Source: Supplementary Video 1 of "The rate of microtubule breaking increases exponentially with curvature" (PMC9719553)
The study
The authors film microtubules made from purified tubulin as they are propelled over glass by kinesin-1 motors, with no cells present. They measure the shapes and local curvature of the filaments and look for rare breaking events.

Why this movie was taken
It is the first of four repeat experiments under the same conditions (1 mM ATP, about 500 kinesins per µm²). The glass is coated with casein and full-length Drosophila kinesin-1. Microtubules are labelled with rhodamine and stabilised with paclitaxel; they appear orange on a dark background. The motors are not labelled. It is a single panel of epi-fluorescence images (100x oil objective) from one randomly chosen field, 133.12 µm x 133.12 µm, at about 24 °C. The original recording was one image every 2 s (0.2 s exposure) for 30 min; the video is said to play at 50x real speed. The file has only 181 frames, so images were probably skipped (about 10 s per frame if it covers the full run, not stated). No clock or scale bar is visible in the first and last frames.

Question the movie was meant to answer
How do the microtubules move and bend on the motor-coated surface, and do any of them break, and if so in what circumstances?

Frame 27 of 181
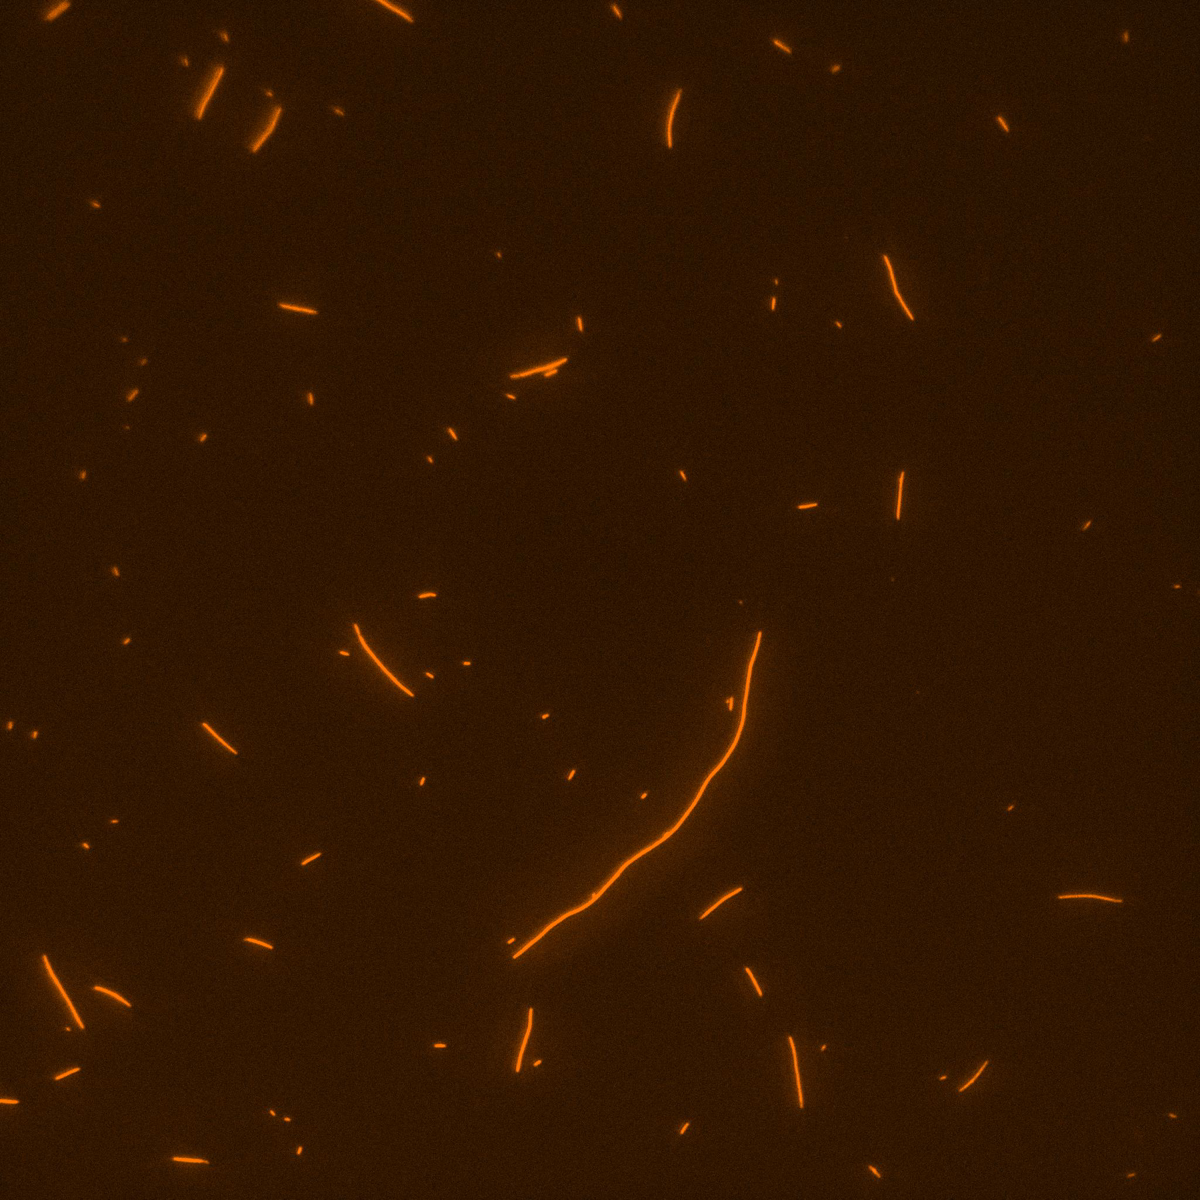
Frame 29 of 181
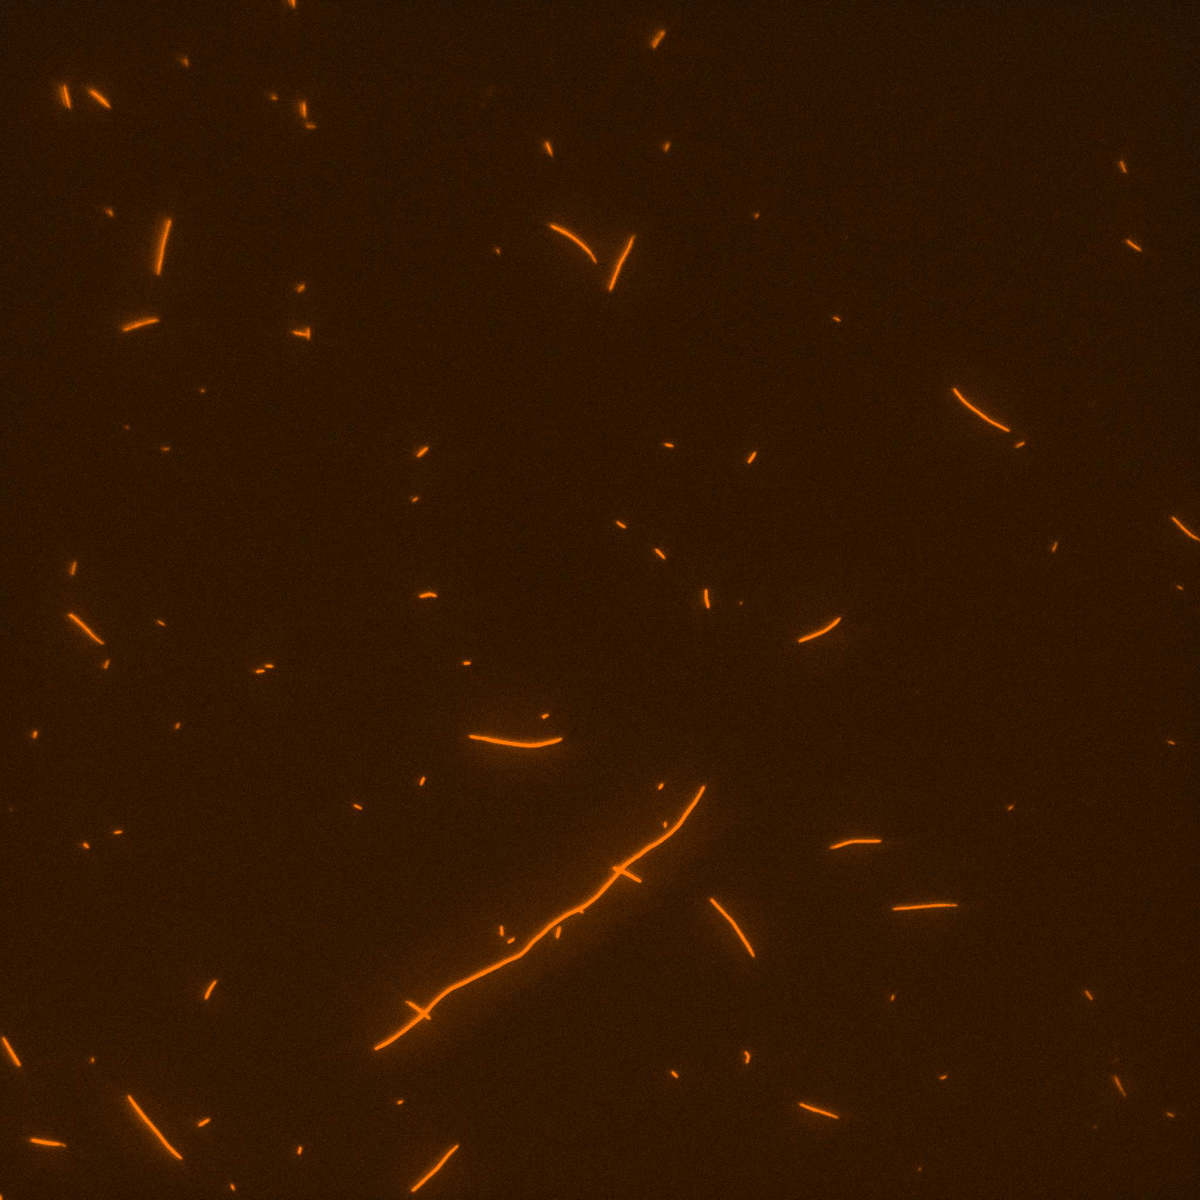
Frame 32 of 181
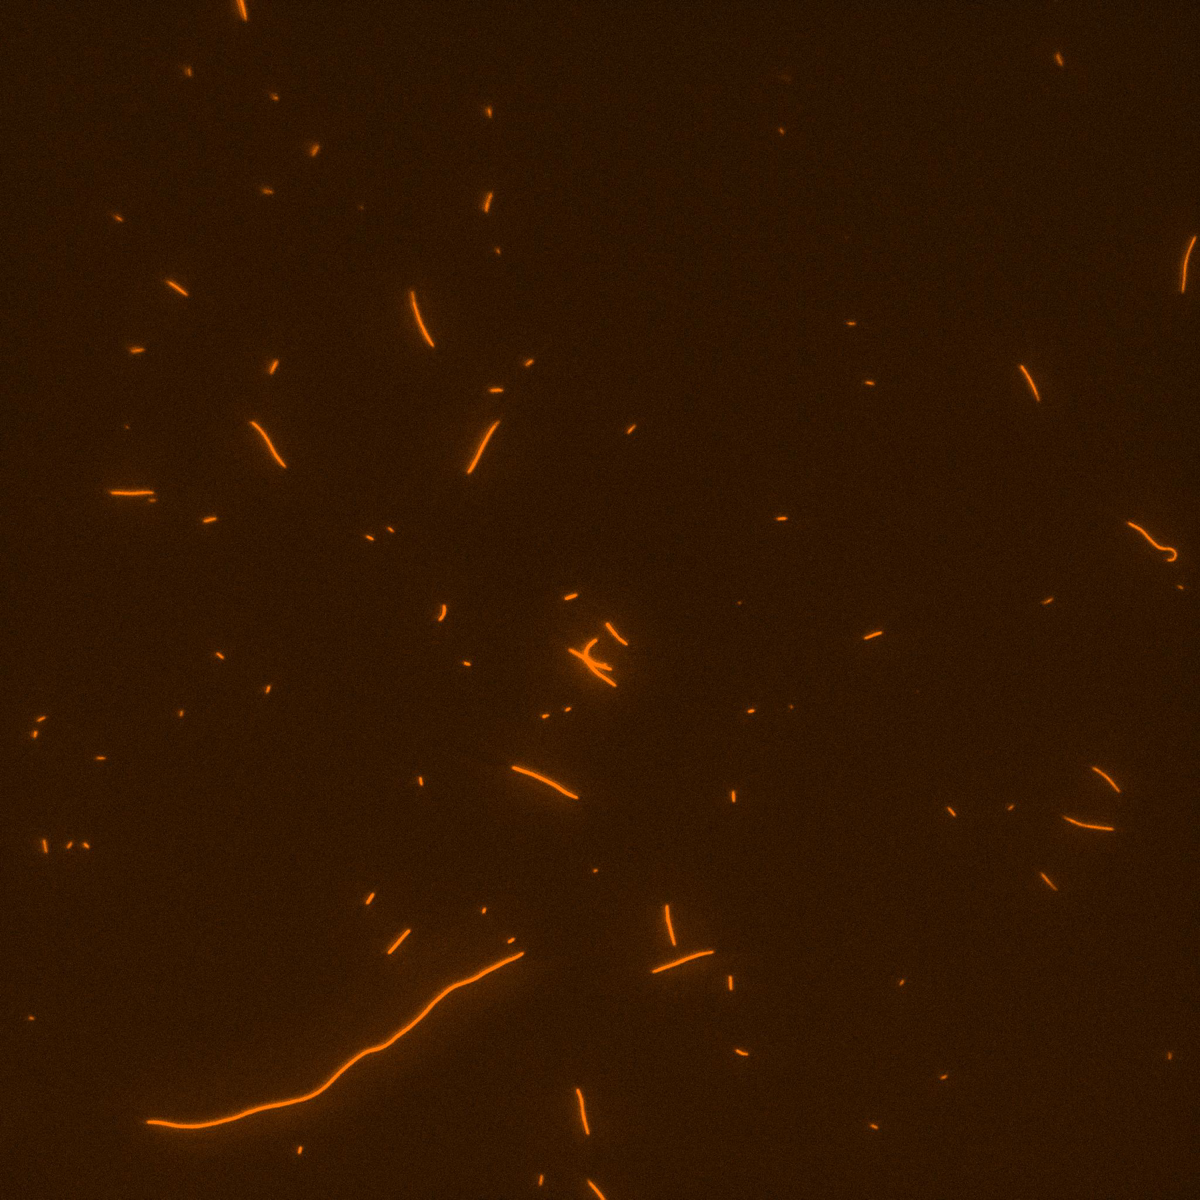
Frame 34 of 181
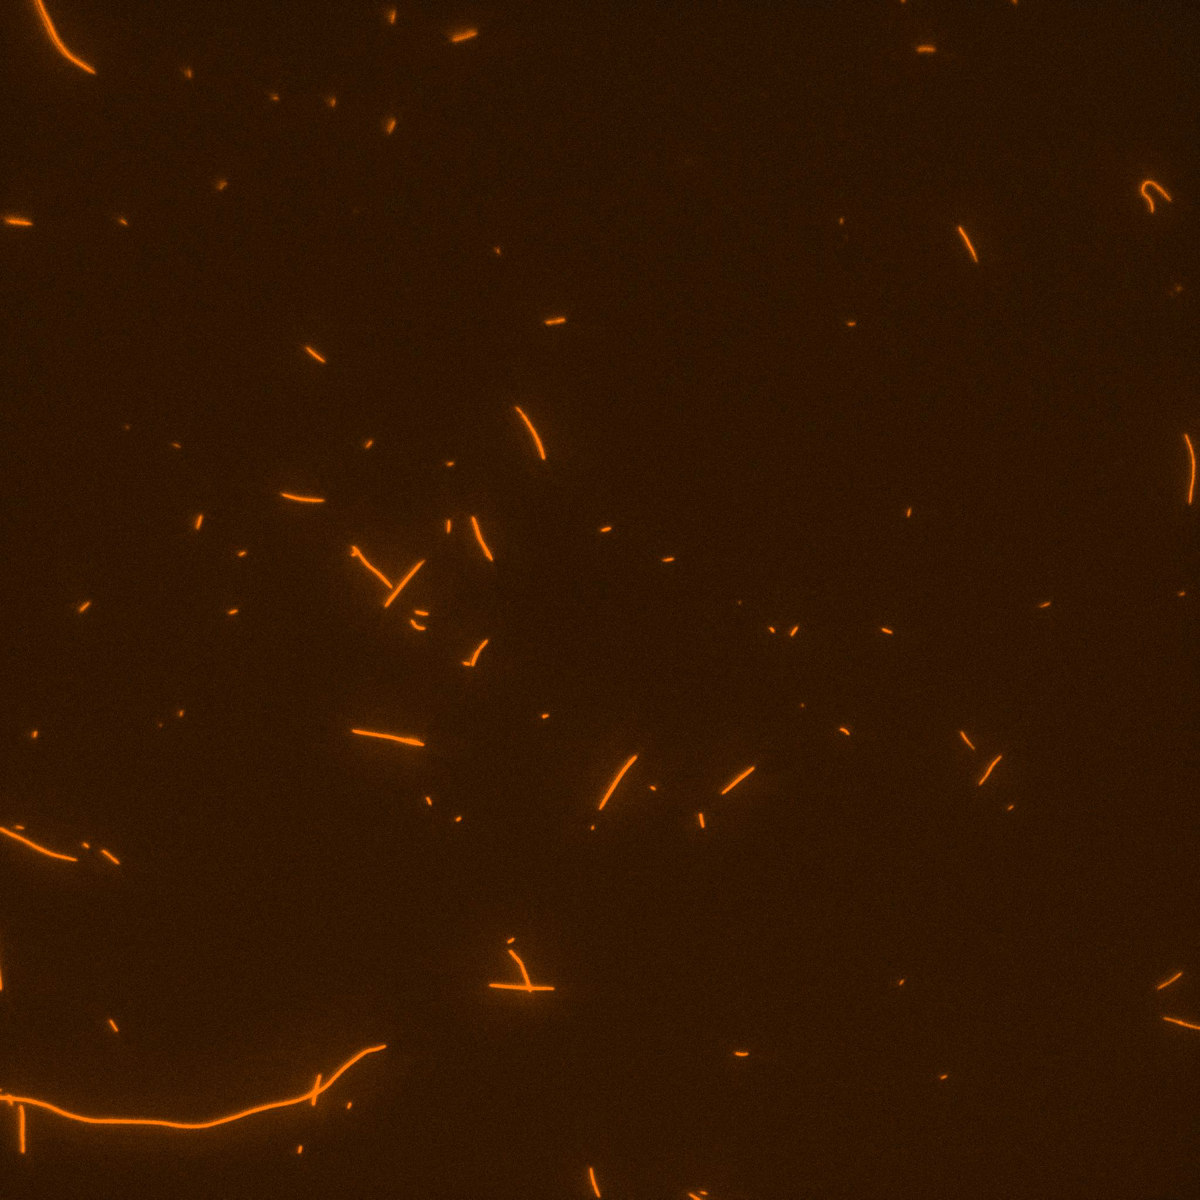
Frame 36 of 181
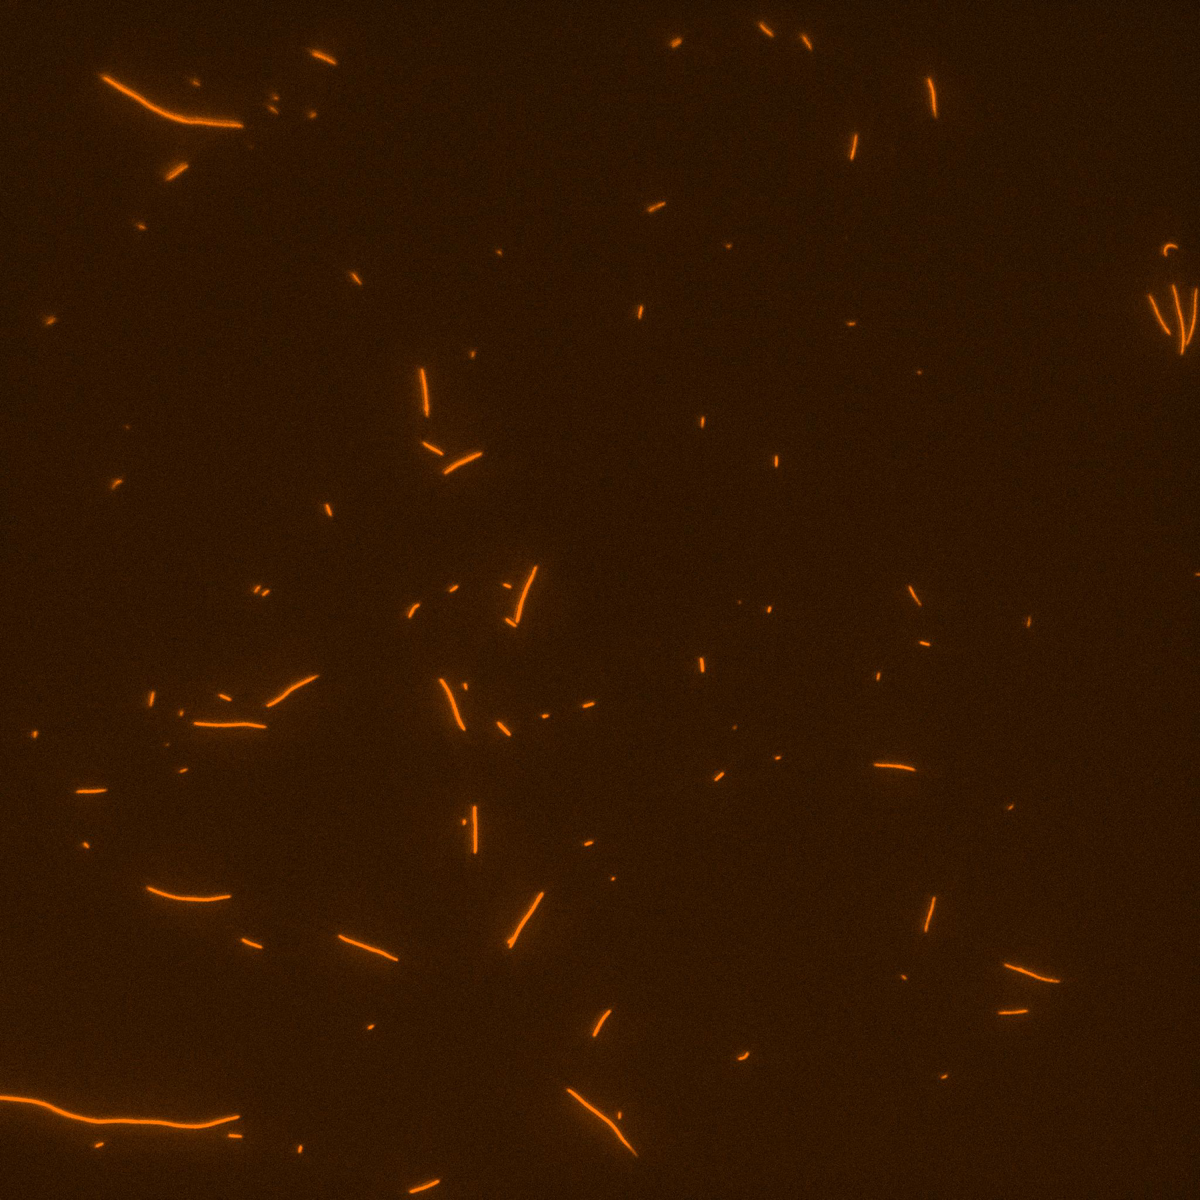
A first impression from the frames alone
A microtubule breaks at a sharp bend while touching a second filament. Seen: the front swings through more than 90° next to the oncoming filament. A Y-shaped contact at frame 31 becomes a tangle at frame 32, and three pieces of about 7, 3 and 5 µm then glide apart. The 7 and 3 µm pieces add up to the original 10 µm. Inference: the partner hindered the front while kinesins kept feeding shaft into the bend until the lattice failed. Most other crossings did no harm, so head-on blocking of a bent tip may differ mechanically from a simple crossing.

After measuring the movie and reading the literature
A bent microtubule snaps; the neighbour's role is unproven
One 10 µm microtubule that had already turned sharply broke into 7 and 3 µm pieces within 10 s while a second microtubule passed through the same spot, but a single event at this sampling cannot show that the neighbour caused the break.

What cannot be shown comes first: the cause of this break. It is one event, the file has about 10 s between frames, and the test that would decide it needs the original 2 s images.

The break itself is real. A 10 µm microtubule gliding up and to the right (frames 29-30) is seen at frame 31 with its front turned about 120° to the left. At frame 32 there are two pieces, about 7.0 and 3.2 µm, beside an intact 5 µm neighbour. At frame 33 all three have separate positions with the same lengths, two of them still overlapping, and they then glide apart. I found no stray 3 µm filament nearby beforehand.

The proposed mechanism, a front blocked by an oncoming filament, is not supported. At frame 31 the neighbour's tip is still 1.0 µm from the bent shaft. Run back at constant speed, it was about 6 µm away when the front reached the bend, so it is unlikely to have caused the turn. The tail's 8.9 µm advance to frame 31 is normal. In the next step one piece advanced only 7.4 µm, slightly below normal, so a brief hold-up remains possible. The 7 µm piece most likely led, which places the break mid-shaft.

Bending is the likelier cause but not a complete one. Two clear breaks in the other movies occur at tight bends with nothing touching. Yet the paper says that unpinned bends rarely break, and its pinned breaks lie within about 4 µm of the tip. It does list one gliding break at 7.0 µm, possibly this one.

I then compared sharply bent filaments across all four movies. A neighbour lay within 1.5 µm in 59 of 379 bent frames, against 1,331 of 8,696 long-filament frames, so company is no rarer or commoner at bends. Length was kept in the next frame in 32 of 59 with a neighbour and 207 of 320 without. That leans slightly against coincidence, but lost length mostly reflects overlap, movement out of range, or two touching filaments mistaken for one. Among the 27 neighbour cases that lost their match, only this event is a clear break by eye; among 28 of 113 lone cases viewed, one is.

Extrapolation does bring the neighbour's tip and the break point together about 1 s after frame 31, so collision assistance stays at about 15%. The source paper already reports breaking of bent gliding microtubules; Figs 3-5 pool events without regard to contact. Nothing beyond an untested coincidence is left as new.

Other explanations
1) Collision-assisted break: B pressed the bent shaft; about 17%. FOR: constant-speed extrapolation puts B's tip on A's track about 1.2 s after frame 31 and the eventual break point there at about 1.4 s (inference); the mid-shaft site is not explained by a pinned tip; length loss is slightly more frequent beside a neighbour. AGAINST: one event; no force or 2 s data; B's heading changed only about 16°; no clear second case.
2) Tip-pinned break with the 3 µm piece in front; about 13%. FOR: 111 of 116 breaks in the paper are pinned and 3.1 µm lies in their tail. AGAINST: Q would have to begin by coincidence at A's old tip, its tail having advanced about 11 µm along the track in 10 s against about 9 free, unless the released shaft sprang sideways.
3) No break, only regrouping; about 3%. AGAINST: length bookkeeping and neighbour tracking.
Photodamage or a prior defect as contributor: not testable here, about 2% as sole cause.

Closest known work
Nearest opened: PMC9719553 (source): same assay and movie, breaking at bends, mostly near pinned tips; contact not analysed. What is left as new is only the coincidence of one mid-shaft break with a passing filament. PMC13159159 (opened, passages): kinesin-driven buckling breaks microtubules, typically at high curvature; different, taxol-free, buckling anchors; no collision mechanism in the passages read. PMC5175155 (opened, passages): says breakage into two shorter microtubules is commonly observed in gliding assays, attributed to photodamage or inactive kinesin; its own finding is lengthwise splitting. PMC3545444 (abstract only, not opened): myosin filaments fragment actin by compression. Searches for crossing- or collision-induced microtubule breaks gave no direct match; they cover open PMC titles and abstracts only.

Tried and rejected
Brightness profiles to match pieces to parent: saturation and uniform labelling make them uninformative. Automated parent-to-two-pieces search in four movies: 48 candidates viewed, mostly two filaments touching or crossing and then separating; it missed the known event, so it gives no break rate. In the main movie 238 of 1,155 isolated long-filament frames lost their length match and 173 matched again within 3 frames; matching is by length and distance only, so this is consistent with harmless crossing but not proof. Video 3 frame 57 rejected as two overlapping filaments; main frame 152 ambiguous; the Video 2 frame 161-165 spiral stays bent without an evident break. First enlargement used wrong crop coordinates for four of five events, redone. Bent-with versus bent-without-neighbour comparison: first run returned nothing, rebuilt with A at frame 31 recovered as a positive control (9.9 µm, curvature 1.36); result inconclusive.

